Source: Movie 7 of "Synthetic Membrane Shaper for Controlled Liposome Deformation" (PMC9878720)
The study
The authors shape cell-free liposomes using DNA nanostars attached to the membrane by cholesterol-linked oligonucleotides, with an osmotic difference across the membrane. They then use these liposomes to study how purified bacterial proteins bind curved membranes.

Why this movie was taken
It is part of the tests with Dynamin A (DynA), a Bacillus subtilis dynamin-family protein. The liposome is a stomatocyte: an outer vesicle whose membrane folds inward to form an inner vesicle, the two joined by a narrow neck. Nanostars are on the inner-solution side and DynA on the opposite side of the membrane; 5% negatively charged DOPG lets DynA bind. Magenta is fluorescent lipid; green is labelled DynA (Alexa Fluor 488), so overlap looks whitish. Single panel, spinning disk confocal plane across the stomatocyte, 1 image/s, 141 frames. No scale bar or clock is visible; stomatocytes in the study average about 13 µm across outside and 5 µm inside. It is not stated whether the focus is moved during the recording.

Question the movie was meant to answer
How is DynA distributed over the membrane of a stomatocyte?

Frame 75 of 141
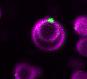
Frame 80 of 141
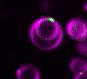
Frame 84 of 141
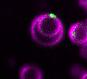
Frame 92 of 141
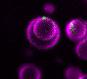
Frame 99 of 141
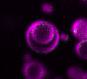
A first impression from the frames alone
A pair of liposomes seems to travel together for over a minute, with DynA recurring at or near their junction late on. In the sampled frames a smaller liposome lies directly below the stomatocyte's neighbour at about 73-81, 92-101, 113-117 and 121-141, while the field around them drifts. No DynA is evident at the junction early on (at 77 it sits elsewhere on the larger liposome's edge). It appears at or close to the junction around 121-129 and again at 137-138. The notes judged tethering over short windows; the long companionship is the stronger evidence. DynA tethers membranes in vitro (cited in the notes), so the pair may be held first by weak adhesion or DynA below detection, then gather DynA as it rolls or ages. Against this, DynA stays with the larger liposome as the smaller one blurs, and sedimented liposomes can drift side by side without a bond. The identity of the smaller liposome over the whole interval is inferred.

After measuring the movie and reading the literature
A paired liposome shows DynA at its contact
In one pair of liposomes beside the filmed stomatocyte, the two stay close at nearly fixed distance for the last 22 seconds with a small DynA spot at their contact; whether DynA holds them together is untested.

The tests that would settle the cause cannot be run here: there is no untouched pair at similar distance, no DynA-free version, no lipid bleaching between the partners and no pulling. This is one pair in one movie.

DynA is a bacterial dynamin relative reported to tether membranes. Here it is added outside liposomes shaped into stomatocytes. The first reader saw the stomatocyte's neighbour (N) and a smaller liposome (S) travelling together, with DynA at their junction late on.

The pairing is measured in 22 of the 69 claimed frames. In frames 120-141 the N-S distance is 19.0 px, SD 0.51; over ten frames it changes by 0.67 px along the axis and 3.59 px across. They swivel at nearly fixed length. The stomatocyte's distances to N and S vary by 1.5 and 3.1 px, but those pairs are twice as far apart, so shared flow between close neighbours is not excluded. Before frame 120 both liposomes are cropped and often blurred; distance ranges from 18.2 to 24.7 px, and windows that include these frames overlap the tightest control windows. Before frame 88 identity is inferred.

DynA at the contact is well supported late. The contact is greener than every other measured arc of S in 22 of 22 frames, and at or above the 98th percentile of stomatocyte rim of equal lipid brightness in 16 of 17. Frame 133 is the exception. Aligned averages show a compact spot at N-S and none where S meets a third liposome, a weaker control because that contact is dimmer and brief.

Two corrections follow. The spot is not simply N's own DynA cluster rolling past: in frames 122, 123, 126 and 127 that cluster sits 125-140 degrees away. The bright spot at 137, however, is that cluster. And late recruitment is not shown: a weaker spot exceeds all S arcs in 12 of 16 frames of 88-103, then is lost in 104-119 (above N's median rim in 3 of 16) while the contact is dim or blurred. Focus is enough to explain the delay, though true recruitment is not excluded.

What holds the pair is untested. DynA is said to tether membranes in trans without GTP (PMC8844932). A narrow lipid neck is nearly as likely, since the paper shows DynA at dumbbell necks and chain junctions (Fig 4; SI Fig 15) and its chains look alike. The paper does not mention this pair. What would be new is only the live view of a DynA patch at one giant-liposome contact, if it is a contact and not a neck. Bleaching S, with and without DynA, would decide.

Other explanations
1. Lipid neck between two lobes, DynA at the neck as the paper describes. FOR: Fig 4d, SI Fig 15c, outline like Movie 5. AGAINST: nanostars inside favour stomatocytes; N has its own inner vesicle and cluster. Untested without FRAP. About 35%.
2. Co-drift of sedimented, near-touching liposomes without a bond. FOR: liposomes are loaded with 37% Optiprep and settle on the chamber floor; close neighbours share flow; controls are not distance-matched. AGAINST: distance SD 0.51 with swivelling. About 20% for 120-141, more likely before.
3. N's own cluster rolling past. Explains bright spots inside N near 124 and 129-130 and at 137, but not two separate spots in 122, 123, 126, 127. Below 10%.
4. Crosstalk or doubled membrane brightness. AGAINST: brightness-matched rim (16/17) and no spot at S-T. The S-T contact is dimmer in lipid (71-97 in 130-133) and lasts 4 in-focus frames, so it is a weak control. About 8%.
5. DynA collects at a contact held by something else. Not excluded.

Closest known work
Nearest opened: PMC8844932, which states, citing earlier work, that DynA tethers membranes in trans and that tethering and lipid mixing need no GTP. Same: DynA bridging membranes. Left as new, if the pair is two liposomes: a DynA patch seen live at one giant-liposome contact. The original in vitro papers were not opened, so they may show it.
PMC9878720 (source, opened): DynA at necks and chain junctions; same look, other DynA side for dumbbells, read as necks.
PMC13329846 (opened): GUV-liposome tethering assay, protein peaks coincide with tethered liposomes; other proteins.
PMC6104087 (opening only): Campylobacter dynamin-like pair tethering membranes.
PMC5792463 (opening only): lectins crosslink GUVs from puncta to junctions.

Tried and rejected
- Tracking before frame 88: fits jumped to the wrong object (gaps -6 to -11 px); discarded.
- Constant separation over 73-141: not shown; window SDs before 120 overlap X-N.
- Late DynA recruitment: not supported, as the signal follows contact focus and is weakly present at 88-103.
- Bright spot at 137 as junction DynA: it is N's own cluster.
- X-N at 80-83 as a touching-but-unbonded control: fitted gap stays above 3 px; not used.
- S-T as a second bonded pair: 12 frames, going out of focus; step SD 1.30 along vs 2.62 across, lag-10 change 5.74 along; not claimed.
- Bright body beside the lower-left liposome with DynA: seen, not measured, not counted.

